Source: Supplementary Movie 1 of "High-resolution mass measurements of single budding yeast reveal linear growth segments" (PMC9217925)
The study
The authors adapt a cell balance ("picobalance") to follow the total mass of single Saccharomyces cerevisiae cells in culture medium at 30 °C, while imaging their morphology by light microscopy.

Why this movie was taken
It is one example of continuous-mode recording. A single prototrophic haploid cell was picked up on the free end of a concanavalin A-coated microcantilever, which was held about 100–150 µm above the dish. A low-power blue laser (about 8 µW) oscillates the cantilever; mass is calculated from the shift in its natural resonance frequency. Left panel: differential interference contrast (DIC) images of the cantilever end with the cell, no fluorescence, one image every 5 min, clock in the corner from 0 to 185 min, scale bar 5 µm. Right panel: total mass (pg) against time (min), drawn as the movie runs; black is raw data sampled every 10 ms, red is a 100 s moving average. A cyan bar on the time axis marks the period the authors assign to S/G2/M phase.

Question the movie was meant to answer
How do the morphology and total mass of a single yeast cell change over time while it is held on the cantilever?

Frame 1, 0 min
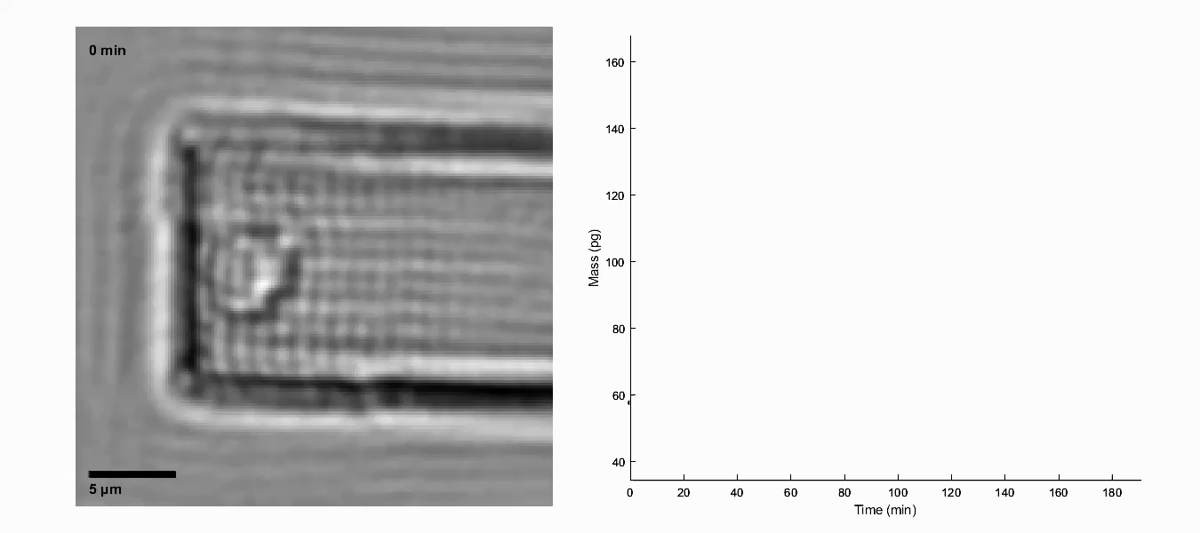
A single haploid budding yeast is held at the tip of the cantilever by concanavalin A, a lectin that binds the mannoproteins of its cell wall, while 30 °C medium supplies its nutrients. Being prototrophic, it can make its own amino acids and nucleobases. Its total mass is mostly water, plus proteins, RNA, wall polysaccharides and stores, so gaining mass requires nutrient uptake, biosynthesis and water entry, with turgor stretching a wall that is being remodelled.

In this species, a cell grows through G1 until Cln–Cdk1 activity relieves Whi5 repression and commits it at Start. Cdc42 then polarises actin and secretion to one site, and most later surface growth goes into the bud. The recording can test whether mass rises steadily or changes pace as growth shifts from the whole cell to the bud and through division.

At the start the cell is compact, about 4–5 µm across, but a knob less than 1 µm wide already interrupts its dark border on the side facing the cantilever base. It is probably a very young bud, which would put the cell just past Start, although diffraction could mimic one in a single image. The first mass point is just under 60 pg, about what a water-rich cell of this size should weigh. One time point cannot show whether it is growing.

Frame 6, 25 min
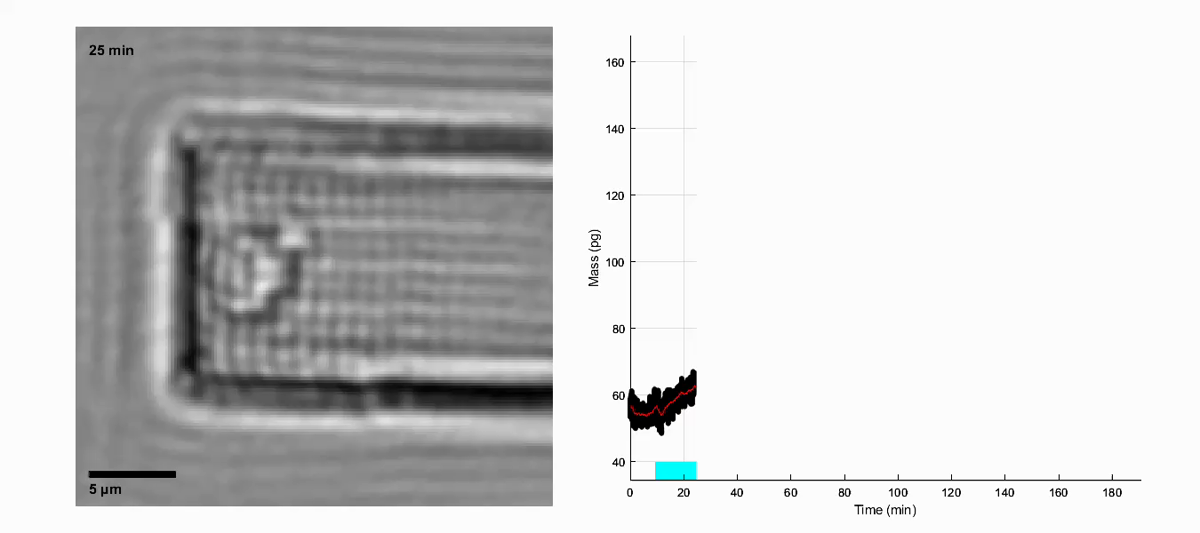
The cell is budding, and its mass has begun to climb. The small knob already present on its side facing the cantilever base enlarges steadily and is roughly 1.5 µm across by 25 min. The authors' S/G2/M bar starts near 10 min, so the bud site was probably active slightly before that mark and the cell had already passed Start, with Cdc42 directing actin cables and secretory vesicles to this site, where wall is loosened and built.

Mass stayed near 54–57 pg for about 12 min, its small dips lying within the noise, then rose to about 62 pg, roughly 0.6 pg per minute. A sphere the size of this bud would weigh only about 2 pg. The mother's rim moves outward by about 0.03 µm, worth perhaps another 2 pg, so visible growth explains about half the gain. The early plateau spans the first appearance of the bud. In other single yeast cells protein synthesis dips to a minimum around budding (PMC9970877), which would fit, but recovery from attachment could also slow growth.

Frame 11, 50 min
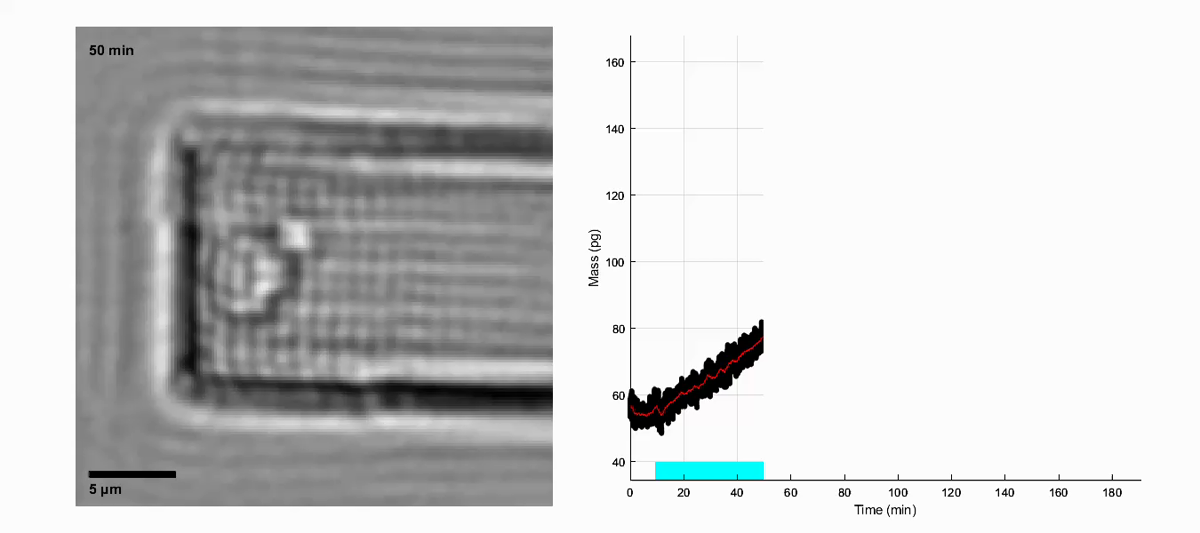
The cell keeps enlarging without pause while still in the authors' S/G2/M phase. Its mass rises from about 62 to 78 pg, again near 0.6 pg per minute, so net biosynthesis and water uptake stayed in step through early bud growth. The small wobbles in the averaged trace are within the noise. A constant rate and gently exponential growth would still look alike here.

The bud becomes more distinct but widens only modestly, from about 1.5 to nearly 2 µm, and stays attached at the same site. A sphere that size weighs about 4–5 pg, so its visible growth explains only a few of the 16 pg gained. Denser cytoplasm could not supply the rest, since yeast density varies by only a few percent. The mother's rim stays in place to within about 0.03 µm, so her swelling could add only about 2 pg. The bud therefore probably extends in depth and looks too small, as polarised secretion into it would predict, though medium moving with the cell could also add apparent mass. DNA replication probably falls in this period, but nothing here reports it.

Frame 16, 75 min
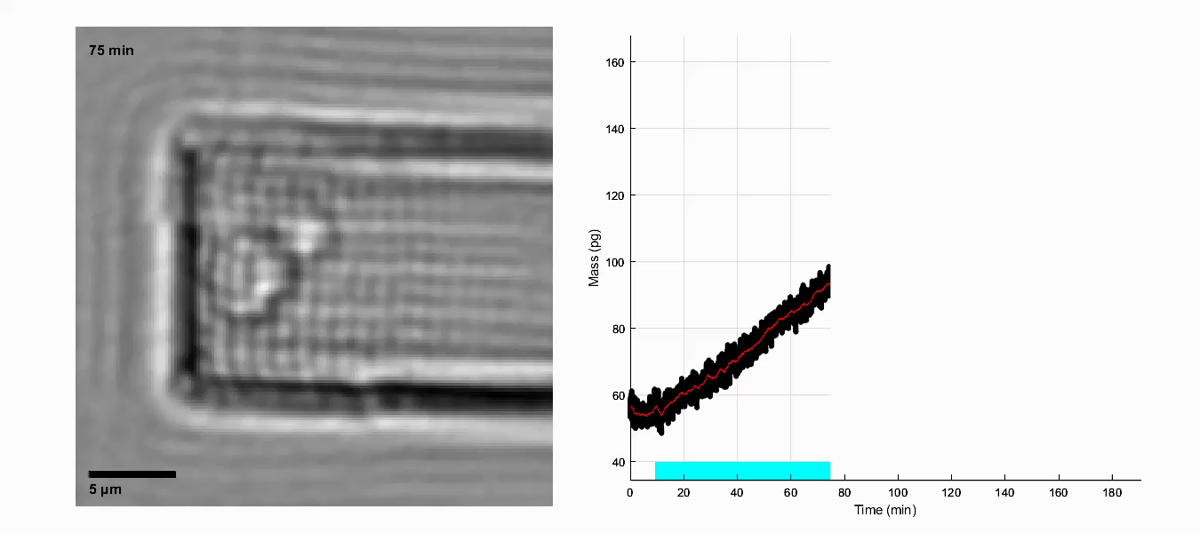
The bud is now clearly enlarging, so growth is increasingly visible in the future daughter. It widens from nearly 2 to about 2.5–3 µm and extends away from the mother, still joined at the same neck, while the mother's outline barely changes. Vesicles are probably still delivering wall-building enzymes and membrane to the bud, perhaps across its whole surface, as happens after the apical-to-isotropic switch driven by Clb–Cdk1 in this species.

Total mass rises from about 78 to 93 pg, some 70% above its early plateau, without a pause. As a sphere, the bud would now weigh roughly 9–15 pg, so its gain explains perhaps a third to two-thirds of this interval's 15 pg. Hidden bud depth could supply the rest; the mother's rim moves too little to do so.

The average remains near 0.6 pg per minute, but the slope looks steeper from about 40 to 55 min (near 0.75), then eases. That hints at changing pace rather than smoothly accelerating growth, though noise leaves this tentative. Nuclear division cannot be judged here.

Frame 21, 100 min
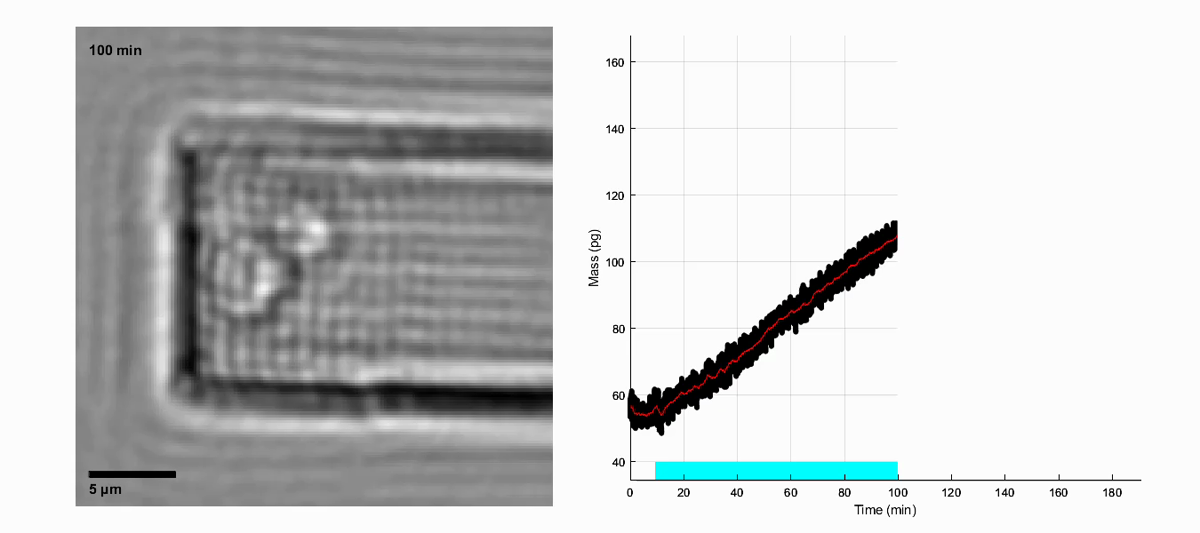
The cell is still in S/G2/M and keeps growing at nearly the same pace, with mass rising from about 93 to 107 pg (around 0.57 pg per minute) and no pause. It now weighs roughly twice its early plateau. That helps with the question left open at 50 min: growth proportional to mass would by now have raised the rate to about 1 pg per minute, so simple exponential growth over this whole phase looks unlikely. Something other than total mass probably limits net synthesis, perhaps nutrient uptake, ribosome capacity or delivery of new surface to the bud; the trace cannot tell which.

The bud becomes slightly broader and rounder, near 3 µm, while the mother's outline hardly changes. This fits growth across the bud surface, but such a small visible gain cannot account for all 14 pg, so hidden bud depth is still needed. Bud and mother remain together, and neither mitosis nor cytokinesis can be judged here.

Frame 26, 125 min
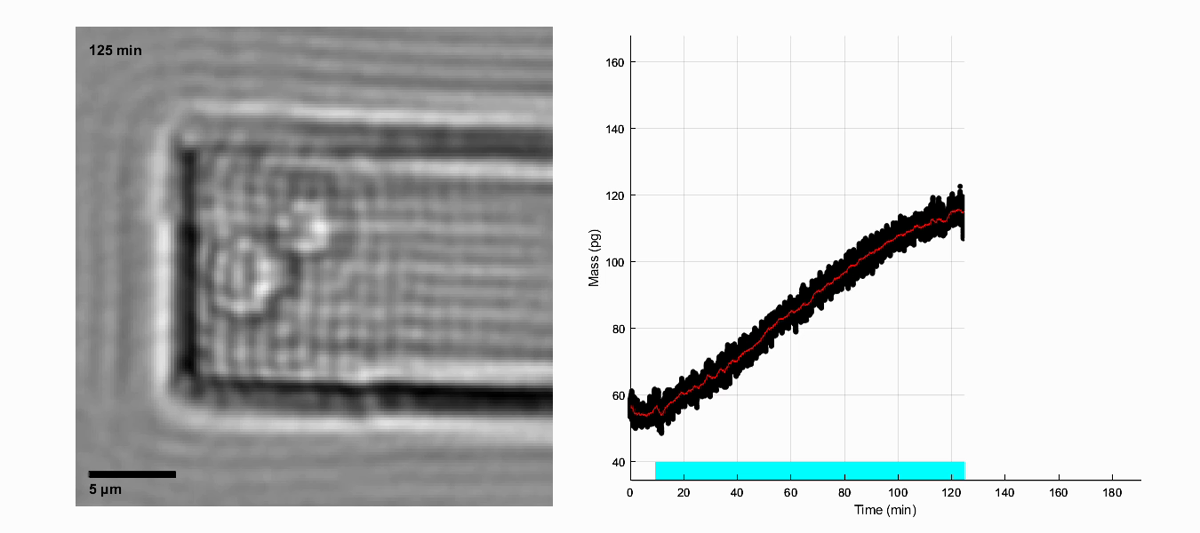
The cell is still gaining mass but has slowed to about half its earlier pace, while still in the authors' S/G2/M phase. Mass rises from about 107 to 115 pg, roughly 0.3 pg per minute. The slope begins easing near 100 min and is shallowest between about 110 and 118 min; the small rise near 120 min falls where the noise widens. A slowdown in a cell this large further weakens growth simply proportional to mass.

The bud pauses with it: its outer edge moves less than 0.1 µm between 100 and 115 min, then shifts outward by about 0.2–0.3 µm by 125 min. Part of that late movement may be the bud tilting, because the edge on one flank moves the same way. Slower growth would fit a cell in mitosis. In this species, bud growth slows late in mitosis, as secretion leaves the bud surface and later turns to the neck to build the septum, and protein synthesis falls to a minimum 10–20 min before mitotic exit (PMC9970877). No nucleus or septum is resolved, so mitosis remains a guess; nutrient limitation or stress could also slow growth. A later return to faster growth would favour a cell-cycle cause.

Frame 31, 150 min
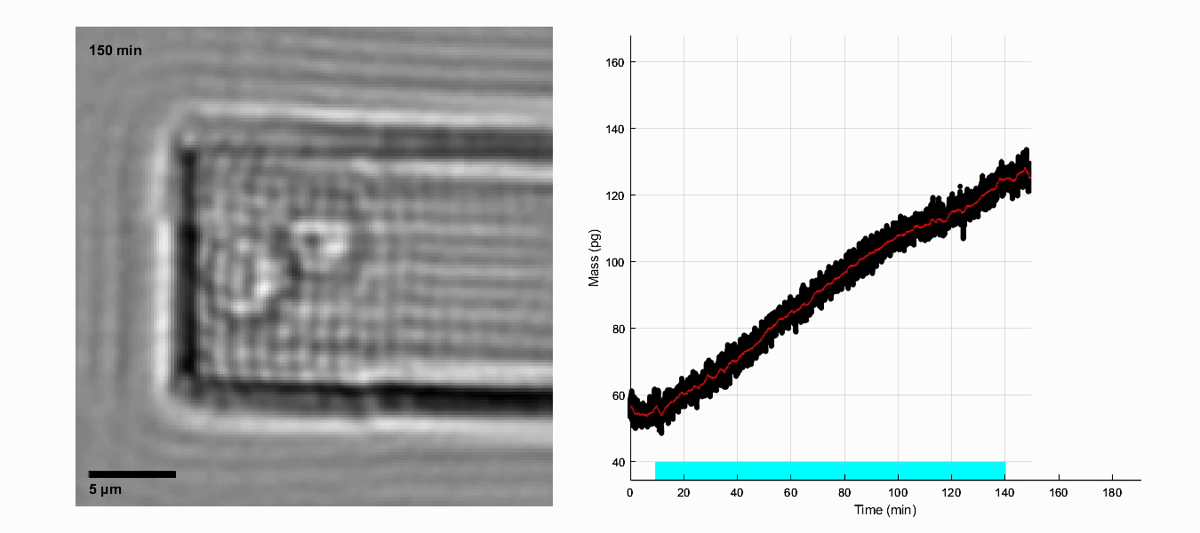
The bud has probably become a separate daughter cell: between 135 and 140 min it abruptly changes position beside the mother by about 0.7 µm and alters its contrast, then nearly holds the new arrangement. The authors end S/G2/M at about 140 min. In this species, a chitin septum closes the neck, then chitinase and glucanases, switched on through Ace2, digest it (PMC4951512). Release of that rigid joint would explain the sudden pivot, although the septum is not resolved. Both cells remain on the cantilever, so the trace still reports their combined mass.

Mass rises from about 115 to 122 pg by 135 min, again near 0.6 pg per minute, and the bud's edge keeps moving outward. This recovery before the pivot makes nutrient exhaustion a less likely cause of the earlier slowdown and fits a transient mitotic slowing, followed perhaps by mitotic exit and cytokinesis. A further 3 pg appears within about 2 min near 137 min. That coincides with the pivot and could reflect the daughter's new position rather than growth, although similar jumps occur elsewhere in the trace. Mass then levels near 125–128 pg. That recalls the plateau near bud emergence and may mark slower G1 growth, but ten noisy minutes cannot establish it.

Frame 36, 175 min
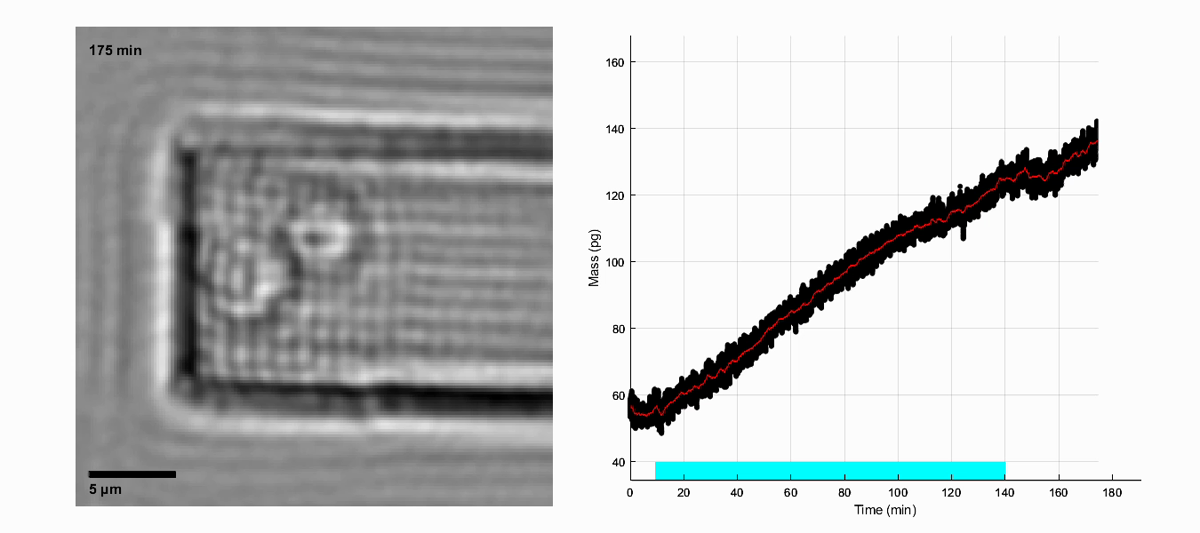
The mother and daughter have resumed net growth after a pause of nearly 20 min. Combined mass stays near 125–128 pg from about 140 to 158 min, then climbs to about 137 pg, again near 0.6 pg per minute. The flat stretch now clearly exceeds the noise.

The mother is now visibly enlarging. Her rim hardly moved while she carried the bud, but it creeps outward by about 0.08 µm on average between 150 and 175 min, most on the side facing the cantilever base. On a cell this size that is worth perhaps 5–6 pg, about half of the gain. In other work the mother's own growth rate peaks in G1, whereas the bud dominates growth while it is attached (PMC10371227), so this fits a mother growing again after division. The daughter's rim pattern shifts sideways by a few tenths of a micrometre, as if she were rolling on a loosened contact, so her enlargement is hard to judge and her movement could slightly affect the mass reading.

Recovery without an obvious change in conditions argues against exhausted nutrients or lasting damage, and favours a pause linked to division. One cell may have passed Start and resumed polarised secretion, but no separate bud is resolved on either.

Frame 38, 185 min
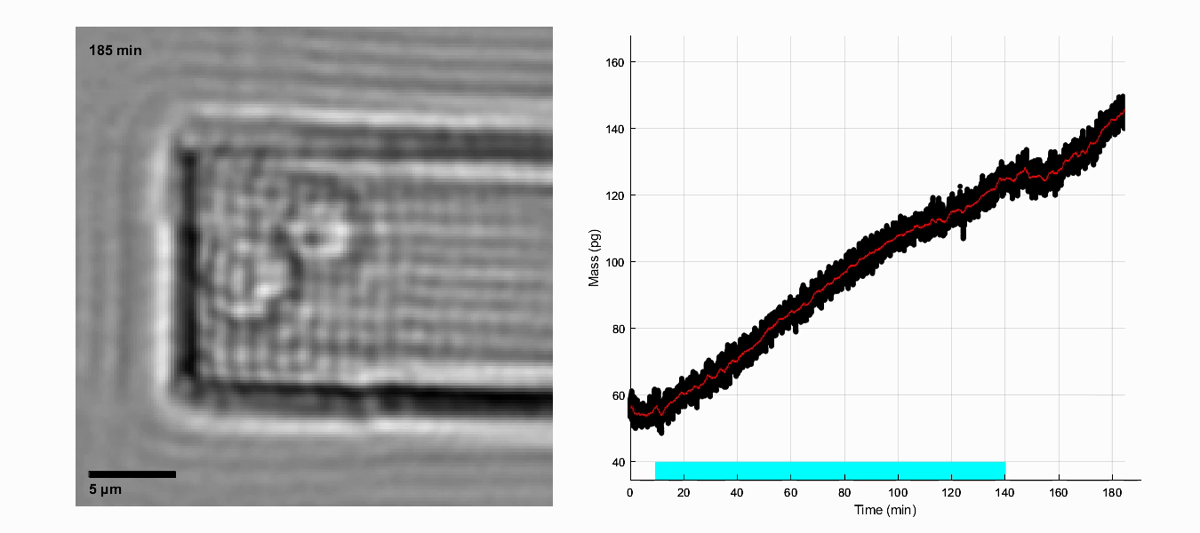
Mother and daughter are still gaining mass at a full pace, so growth has recovered from the pause around division. Combined mass rises from about 137 to 145 pg, near 0.75 pg per minute, a little above the 0.6 typical of the budded phase and similar to the fastest earlier stretch around 45–55 min. The rise is uneven, about 1 pg per minute before 180 min and about 0.65 after, so ten minutes cannot establish a faster steady rate. Two separate cells, each with its own surface and secretory system, could be growing in parallel.

The mother's rim continues outward, by about 0.12 µm in all since 150 min, again most on the side facing the cantilever base. That would be worth roughly 8–9 pg, close to half of the 19 pg gained since 158 min; the rest is probably in the daughter or hidden in depth. The mother's bulging side lies next to the old bud site, where haploids usually bud again, but no knob separates from her outline as the first bud did. Swelling of the mother is therefore the simpler reading, and renewed budding remains unproven.

Overall, mass rose about 2.6-fold from 55 pg, with pace changes near budding, late S/G2/M and separation.

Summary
A budding yeast gains mass by turning nutrients into protein, RNA and wall while taking up water. After Start, Cdc42-directed secretion sends most new surface into the bud, as known from other work. This small cell, probably carrying a bud under 1 µm wide from the first image, held near 55 pg for about 12 min. Mass then rose at a nearly steady 0.6 pg per minute to 107 pg at 100 min, while the bud widened to about 3 µm and the mother's outline barely changed. Growth slowed to about 0.3 pg per minute around 100–120 min, and the bud's edge stood still until about 115 min, perhaps during mitosis. Both then recovered before the daughter pivoted abruptly between 135 and 140 min, probably as the septum was digested and the rigid neck gave way. Combined mass paused near 125–128 pg until about 158 min. It then climbed to 145 pg by 185 min while the mother's own outline expanded by about 0.1 µm, with both cells still on the cantilever.

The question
This movie answers the question partly. For total mass the answer is clear: it rose about 2.6-fold, in near-linear stretches separated by slower periods near budding, late S/G2/M and separation. Simple exponential growth does not fit, because the rate stayed near 0.6 pg per minute while mass doubled (trace at 50 and 100 min), then fell. For morphology the answer is coarser: the 0, 50, 100 and 150 min frames show a cell with a tiny knob, a small bud, a large bud and a repositioned daughter. Diffraction hides depth, nucleus and septum, so the link between pace and cycle stage is correlative, and this is one cell.

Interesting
First, growth slowed before separation and recovered while the authors' S/G2/M phase continued, and the bud's edge paused with it. It could mark mitosis: other work finds protein synthesis lowest around budding and 10–20 min before mitotic exit (PMC9970877), close to two of the slow periods here. Another cell, in Supplementary Movie 2, also slowed before its daughter moved. I am fairly sure of the slowing, unsure of the cause. Imaging a spindle or myosin-ring marker with mass, and repeating in cells arrested in metaphase, would test it.

Second, mass rose more than visible size. Spheres matching the final outlines would weigh perhaps 80–100 pg, not 145. Hidden depth is likeliest; medium moving with the cells could also add apparent mass, and daughter position matters, since the reading in Supplementary Movie 2 jumped by tens of picograms as the daughter moved. Confidence is low to moderate. Three-dimensional imaging with a wall or membrane dye, and calibration beads at several positions, would separate these.

Third, the mother hardly widened while budded, then began to swell from about 150 min, as growth resumed. This fits growth moving back to the mother in G1 (PMC10371227), and could account for nearly half of the late gain. The swelling is small, near the limit of these images, and an unresolved new bud could add to it. Longer recordings with Whi5 and septin reporters, or removing the daughter, would show which cell grows.

